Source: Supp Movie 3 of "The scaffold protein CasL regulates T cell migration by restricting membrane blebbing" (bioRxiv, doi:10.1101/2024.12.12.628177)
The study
The authors remove CasL (also called HEF1 or NEDD9) from primary, activated mouse CD4+ T cells, by CRISPR or by using germline knockout mice, and test how the cells migrate on surfaces coated with integrin ligands.

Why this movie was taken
It adds an actin marker to the high-magnification live imaging of migrating cells. The cells are CD4+ T cells from CasL-/- germline knockout mice, expressing lifeact-GFP, which labels F-actin, on glass coated with ICAM-1. No wild-type cell is shown for comparison. There is a single panel, one fluorescence channel, shown in false colour; the colour scale is not explained, but it presumably runs from black and purple (low signal) through orange to yellow and white (high). 63x objective, 1 s between frames; the printed clock runs from 00:00 to 00:45, although the legend says 1 min in total. Scale bar 10 µm. The paper does not identify the separate smaller object in the first frame.

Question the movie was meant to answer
Where is the F-actin signal in the cell, and how does it relate over time to changes in the shape of the cell edge?

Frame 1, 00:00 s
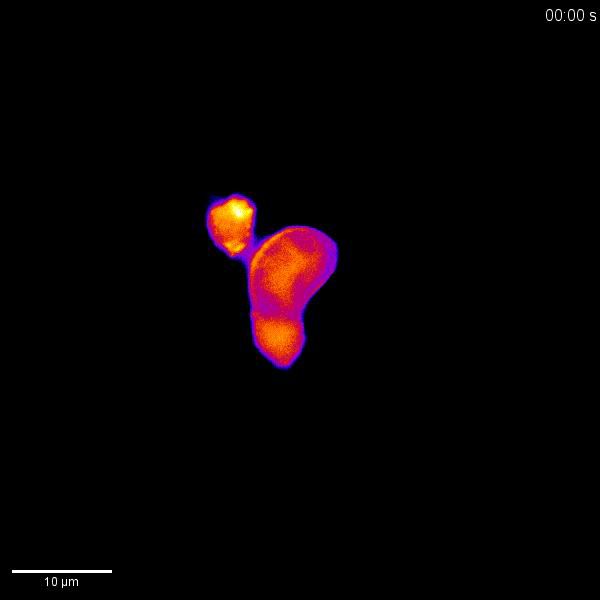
This T cell crawls by coupling actin to adhesion: LFA-1 grips the ICAM-1 on the glass while actin polymerisation pushes a thin, broad front forward and myosin-driven contraction pulls in the rear, the uropod. CasL is known from other work as a scaffold that Src-family kinases phosphorylate downstream of integrins, allowing it to recruit partners such as Crk and pass adhesion signals to the cytoskeleton. This cell lacks it, so the movie asks how F-actin tracks edge movement without CasL; with no wild-type cell here, it cannot show what the loss changes.

The cell is already polarised, about 14 µm long, with a broad curved lobe joined through a slight waist to a narrower, tapered end. These are probably the front and uropod, though one frame cannot give the direction of travel. Lifeact is enriched in a thin arc along the lobe's flank facing the small object, while the opposite margin is dim, so cortical F-actin looks asymmetric. The diffuse signal in the lobe's centre and tapered end may largely reflect cell thickness and unbound probe. The brighter neighbour, touching or nearly touching the lobe, could be a fragment or part of another cell; its identity is unknown.

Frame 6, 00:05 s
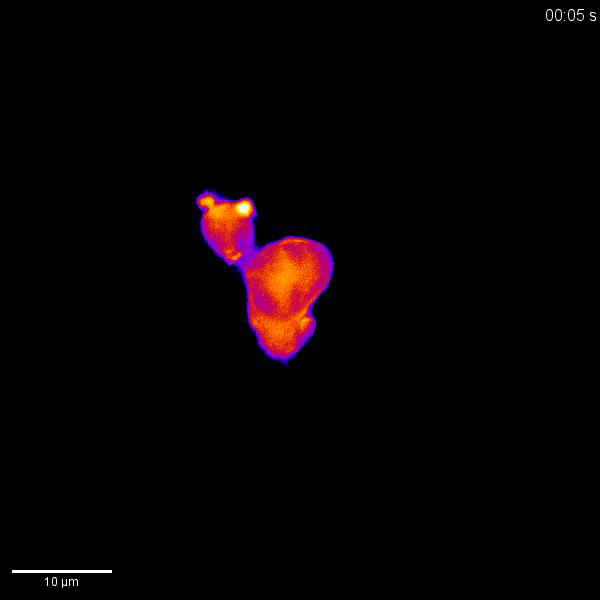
The cell is contracting along its long axis while pushing out a new side bulge, in a sequence that resembles blebbing. It shortens from about 14 to 12.5 µm as both ends draw inward, and the lobe becomes rounder. The bulge starts beside the waist, on the flank of the tapered end: a small bump at 1 s is a broader, lifeact-poor swelling by 3 s, and holds a bright F-actin spot by 5 s. Probably cortical tension and internal pressure push membrane out first and actin reassembles beneath it, though a thin actin-driven sheet that thickens later could look similar. The lobe's flank arc fades, leaving a weaker rim at its far end, so cortical F-actin is being redistributed.

This protrusion weakens my guess that the tapered end is the uropod. The neighbour also extends a knob that starts dim and then gains lifeact signal, while a corner spot brightens and condenses; it is active, not inert debris. Its persistent dim bridge leaves open whether it belongs to this cell.

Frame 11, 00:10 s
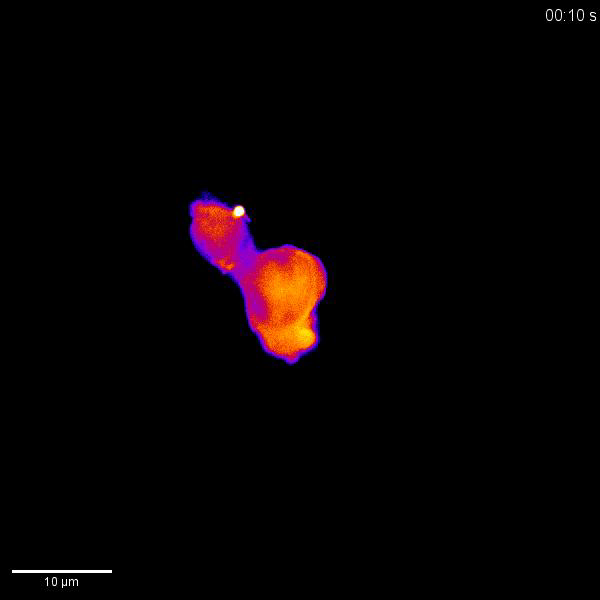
The neighbour and the T cell are becoming more broadly joined, which favours their being one cell, with the neighbour a flattened region of it. The bridge widens from about 1 µm to 2-3 µm, through a lifeact-poor zone that spreads along the neighbour's inner flank. Two cells overlapping or adhering could still look similar, since no membrane marker separates them.

The body shortens to about 12 µm, mostly because the lobe's far edge draws in by 1.3 µm, and its signal rises while the neighbour's interior dims. This opposite change argues against simple bleaching. The neighbour's footprint grows by about 15% while its summed lifeact signal stays nearly the same, so it is probably spreading and thinning rather than losing F-actin or passing cytoplasm to the body. The body, in turn, probably thickens as it contracts.

The side bulge does not retract: after little change until 8 s, it broadens and fills with lifeact signal, becoming the body's brightest region. That fits actin recovering in a bleb, although thickness may contribute. The neighbour's knob flattens back into its edge behind a faint fringe, and its corner spot tightens into a dense, roughly 1 µm focus, perhaps compacted F-actin.

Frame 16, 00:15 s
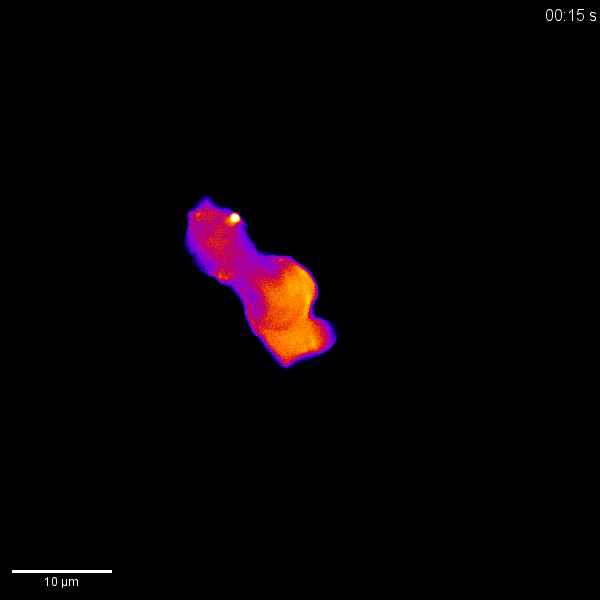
The cell launches a second, much faster protrusion from the same side bulge, strengthening the case for pressure-driven blebbing. The bulge's bright lifeact patch fades by 13-14 s while its edge creeps outward; then, between 14 and 15 s, a rounded bulge advances about 1.5 µm. In other cells, actin polymerisation usually pushes edges far more slowly. The new margin is lifeact-poor, with a faint brighter band left behind it, as expected if membrane outran the old cortex, which probably weakened there first. Thin cytoplasm at the margin could also look dim.

Meanwhile the lobe's outer edge keeps drawing in steadily, by about 1.4 µm, and lifeact concentrates along its flank beside the deepening notch next to the bulge. Contraction of this cortex could be driving cytoplasm into the bulge, but myosin is not imaged.

The link to the neighbour widens to roughly 4 µm and becomes a smooth neck with similar signal on both sides, so one continuous cell is now the likelier reading. The neighbour spreads a little further and looks dimmer, but its summed lifeact signal does not fall, which again fits thinning. Its dense focus persists, shifting slightly inward with the edge.

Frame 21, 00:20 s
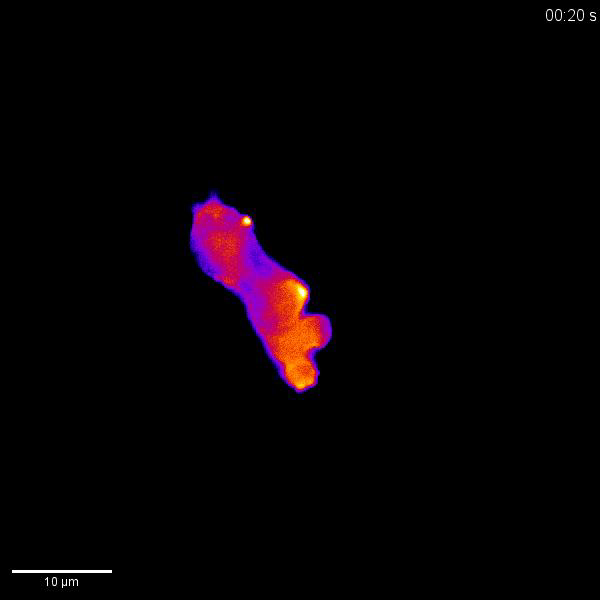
The cell forms a new bleb, this time at its tapered end, and here the sequence is clearest. Between 17 and 18 s the tip jumps outward about 2 µm as a rounded, lifeact-poor bulge. By 19 s the bulge carries more signal with a faint rim, and by 20 s F-actin is brightest at its far tip. Membrane therefore probably detached or broke through weakened cortex, and a new cortex assembled beneath it within about 2 s. The older side bulge peaks at 16 s and is already retracting slowly, by about 0.7 µm, with its base pinched on both sides; one bleb is being withdrawn while the next expands.

As these bulges form, the lobe narrows by about 1.3 µm and its flank F-actin condenses into an intense patch at the shoulder above the notch. This could be a contracting cortex driving cytoplasm toward the tapered end, though folded membrane could add to the signal.

The former neighbour now runs smoothly into the body, further favouring one cell. Its dense focus moves about 1 µm toward the body's side as it shrinks and dims, while fine spikes persist at its far end, possibly retraction fibres. My early uropod label for the tapered end now looks doubtful, but without net movement blebs alone cannot define the front.

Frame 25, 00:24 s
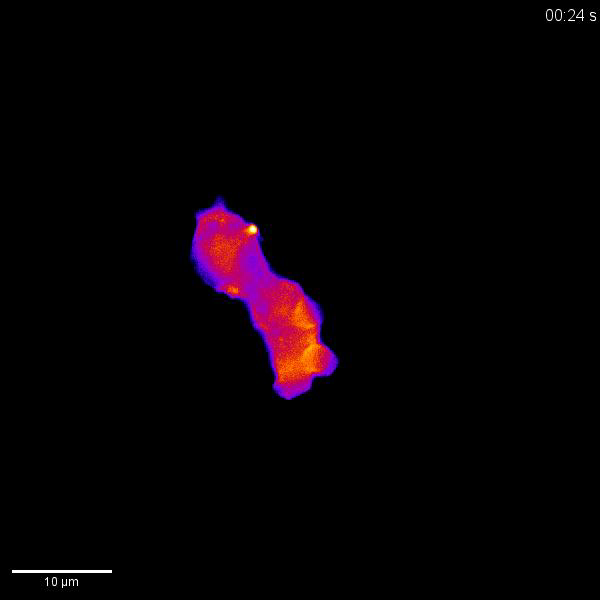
The cell now blebs repeatedly along one flank, with new blebs opening in the notches beside the older ones. From 21 to 22 s, membrane starts to fill the notch between the side bulge and the tip, and by 24 s it is a rounded, lifeact-poor bulge with an F-actin arc at its base. The shoulder notch fills by about 1.5 µm between 23 and 24 s, leaving a lifeact-rich wedge inside. Over the same seconds the older side bulge between them withdraws by about 1.2 µm, so expansion and retraction run side by side on this flank. The internal bands are probably old cortex left behind as membrane detached; in Dictyostelium, concave edges also favour blebs (PMC5532237). The shoulder's F-actin patch fades before its notch fills, perhaps as its cortex disassembles.

The tip gains a dim, angular margin, either another bleb or a thin actin-driven sheet. The far end and its dense focus move about 1 µm toward the body while the tip advances slightly. This net shift suggests that the tapered end leads and the former neighbour trails, reversing my initial front-rear guess.

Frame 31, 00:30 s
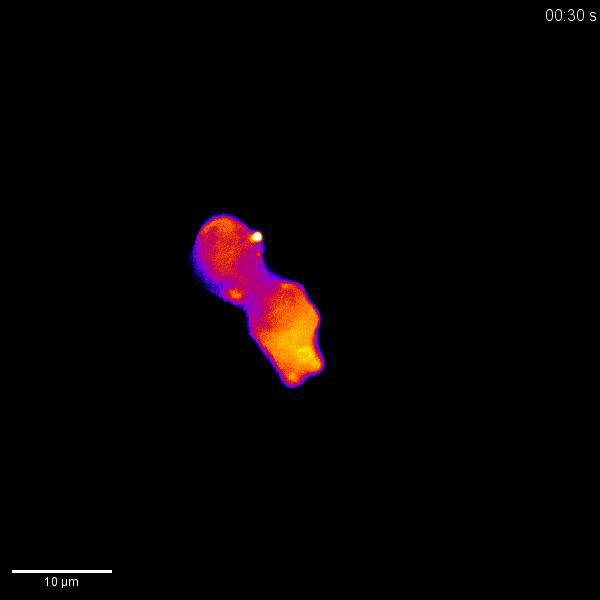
The newest blebs pass from expansion to retraction, the phase in which a rebuilt cortex normally pulls the membrane back. Over 25-26 s they still carry lifeact-rich arcs inside dimmer margins, and the shoulder bleb still creeps outward by about 0.6 µm. By 27-28 s these arcs blur as signal fills the blebs, consistent with old cortex disassembling while new cortex forms at the membrane. The bleb beside the tip then withdraws by about 1.3 µm and the tip by about 0.9 µm, whereas the shoulder bleb gives back only its late gain. Retraction is gradual, about 0.3 µm/s against up to 2 µm/s in the fastest expansion, and probably needs myosin, which is not imaged.

The far end also contracts: its spikes are absorbed, its margin rounds up, and an F-actin arc builds along it, while the dense focus persists. As the cell shortens, the tapered half brightens most, through actin assembly, thickening or both.

Because the tip gives back its gain as the far end draws in, my claim that the tapered end leads is now weaker; this looks more like contraction from both ends.

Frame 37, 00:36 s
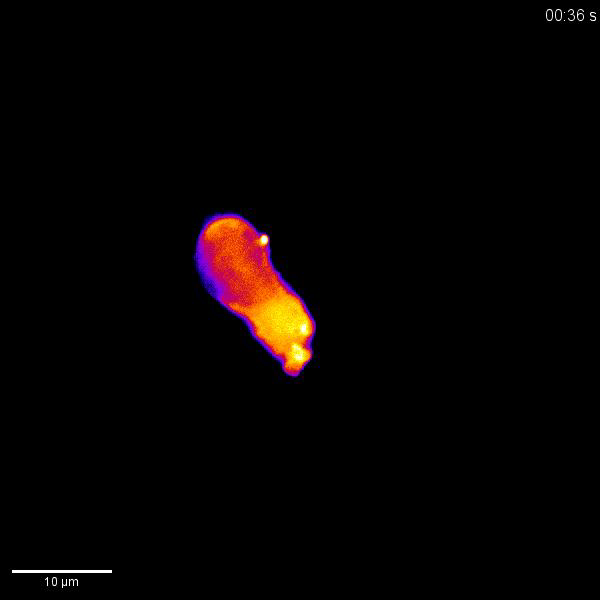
The cell now contracts mainly at its tapered end, while the former neighbour holds its place and fills out. The tip withdraws about 1 µm and its side corner about 1.5 µm, but the far end, which drew in until about 28 s, barely moves. At the tip, lifeact condenses into a small ring by 31 s and a bright patch by 32-33 s as the old blebs shrink into a pinched knob. This is probably bleb cortex being compacted, though piled-up membrane or thickness could add signal. A second focus appears on the flank above the new notch by 36 s.

Meanwhile the shoulder bleb is absorbed, the waist widens by about 1 µm, and lifeact signal spreads through it into the far half. The share of the cell's summed signal lying beyond the waist rises from about 41% to 49% while the total changes by only about 5%, so material is probably moving across rather than each half brightening on its own. Contraction is probably driving this flow, which strongly supports one continuous cell. The tapered end again looks uropod-like, perhaps after a polarity switch, but the far end has not advanced, so direction stays unproven. Its F-actin arc and dense focus persist.

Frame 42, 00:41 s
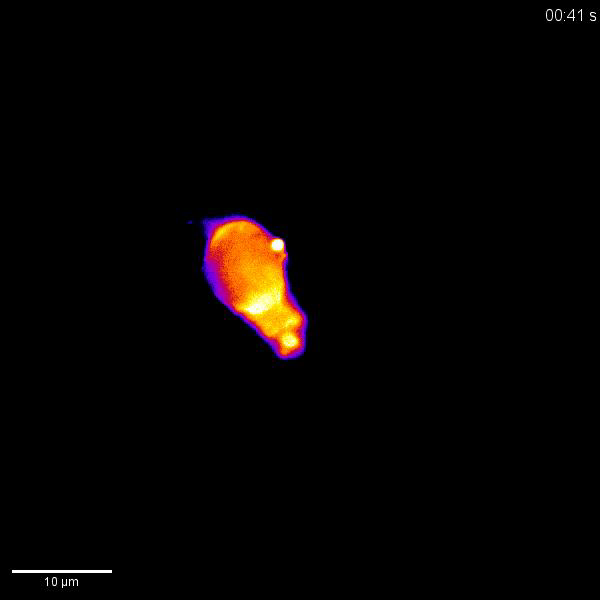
The cell is still shortening from its tapered end and gathers F-actin where the two halves meet. It loses about 2 µm of length, nearly all because the tip draws in by about 1.8 µm, while the far half brightens, bulges more than 1 µm outward on the focus side and draws in by a little less on its other flank. The share of summed lifeact signal beyond the waist rises from about 49% to 63% with almost no change in the total, which again fits contraction driving cytoplasm that way. Lifeact builds into a transverse band at the waist by 39 s, the body's brightest region by 41 s, as the flank focus fades. The band could be contractile cortex or compressed, thicker cytoplasm; myosin is not imaged.

At the tip, the pinched knob lasts until 39 s, then a lifeact-poor margin fills its notch at 40 s, perhaps a small bleb.

At the far end, a dim corner sharpens outside the F-actin arc from 39 s, with a faint speck beyond it at 41 s. It may be a retraction fibre or a thin protrusion. The dense focus enlarges and brightens, so it is still changing. The tapered end looks more rear-like, but the far end has not clearly advanced.

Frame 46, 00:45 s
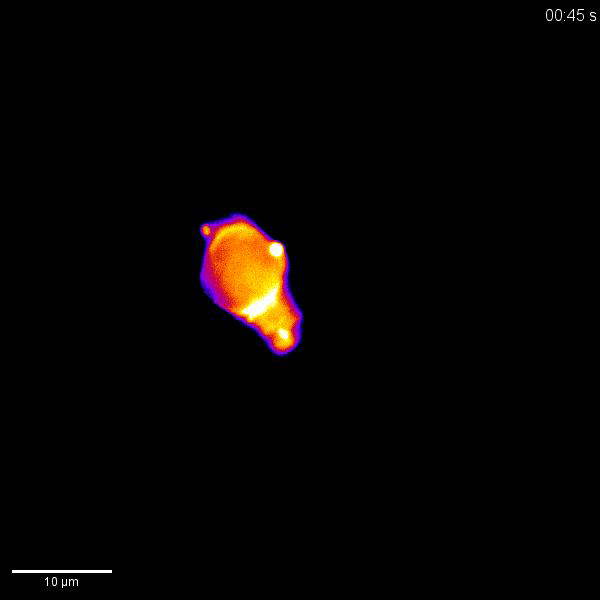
The cell now organises its F-actin into a sharp transverse band between its halves. The broad patch at the waist becomes an intense bar 4-5 µm long by 43 s and then persists. This looks more like a contractile cortical structure than thickness alone, but the waist does not clearly narrow, so active constriction is unproven. The tip draws in only another 0.5-0.8 µm as its patch condenses into a smaller focus.

At the far end, the speck moves about 1.9 µm inward and brightens into a knob on the dim corner, favouring a retracting fibre over a new protrusion. The dense focus grows further but had a different origin, having condensed from a broader corner patch early on. The dim margin outside the F-actin arc widens by about 0.5 µm, perhaps a slow bleb or a thin sheet.

Across the movie, new bulges start lifeact-poor, F-actin follows, and retraction comes later: a bleb-like cycle. By now about two thirds of the lifeact signal lies beyond the waist, and its centre has moved 2.7 µm toward the far half since 28 s. This bulk shift favours the far half as the leading part, but its end has not advanced, so the front stays uncertain, and without a wild-type cell, so does CasL's role.

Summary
In a migrating T cell, LFA-1 grips ICAM-1 while cortical F-actin shapes the edge; pressure can also push membrane out as blebs, which a rebuilt cortex pulls back. In the first 20 s this CasL-/- cell's lobe retracts steadily, its outer edge drawing in about 5 µm, while a side bulge forms, the neighbouring object spreads and thins, and the bridge between them widens. The two are probably one cell, although no membrane marker proves it. Fast, rounded, lifeact-poor bulges appear at 14-15 s on the side bulge, at 17-18 s at the tapered tip, and at 21-24 s in the notches along one flank, while the older side bulge is already retracting. From about 26 to 30 s the internal arcs blur and the newest blebs retract. From 31 s the tapered end draws in and the far half fills: its share of the summed lifeact signal rises from about 41% at 30 s to 68% at 45 s with under 10% change in the total, the best evidence for one cell with cytoplasm moving across the waist. Total length falls from about 21 µm at 24 s to 15 µm at 45 s, as a sharp F-actin band forms at the waist. The signal's centre first moves about 3.4 µm toward the tapered end, then from 28 s returns 2.7 µm toward the far half, so net progress is small and the front remains uncertain.

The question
The movie answers this partly. F-actin is not highest at newly expanding edges: it lies in arcs at bleb bases (24 s), at the tapered end as it retracts (36 s), in an arc inside the far margin, and in a waist band (45 s). In time, the edge moves first and F-actin follows. The clearest case is the tip, which jumps out lifeact-poor at 17-18 s and is F-actin-bright by 20 s; retraction follows from about 28 s. This fits blebbing, but without membrane, myosin or volume markers, thin actin sheets and thickness effects remain possible. The general brightening after 25 s should not be read simply as actin assembly: the footprint shrinks by about a quarter while the summed signal rises only about 20%, so much of it is probably thickening. In the study's unlabelled companion movies, a wild-type cell keeps pushing thin, broad sheets at its front, whereas a CasL-/- cell puts out rounded bulges around its broad end. That comparison suggests what CasL loss changes; this single cell cannot.

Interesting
The new blebs cluster on one flank and the tapered tip, often beside older ones, while the opposite flank stays smoother. This could mean local cortical weakness, poor membrane-cortex attachment, or an effect of concave edges, which favour blebs in Dictyostelium (PMC5532237). I am moderately confident of the pattern, less of the cause. Imaging membrane with phospho-ezrin or myosin reporters, or expressing active ezrin, would test it.

The waist band sharpens at 41-45 s as the tapered end empties. It could be a contractile ring that squeezes cytoplasm into the far half, or a fold between a thick and a thin region. I am confident that the signal concentrates there, not that it contracts. Myosin imaging, z-stacks and blebbistatin would help separate these.

The dense focus condenses from a broader corner patch in the first 8 s, shrinks and dims until about 22 s, then regrows. Between 10 and 45 s it moves about 5 µm toward the body, about 0.15 µm/s. It might be an actin cluster carried by cortical flow, or one simply carried along as the far half changes shape. My confidence is low. Adhesion imaging by TIRF and photobleaching would test whether it is anchored and turning over.

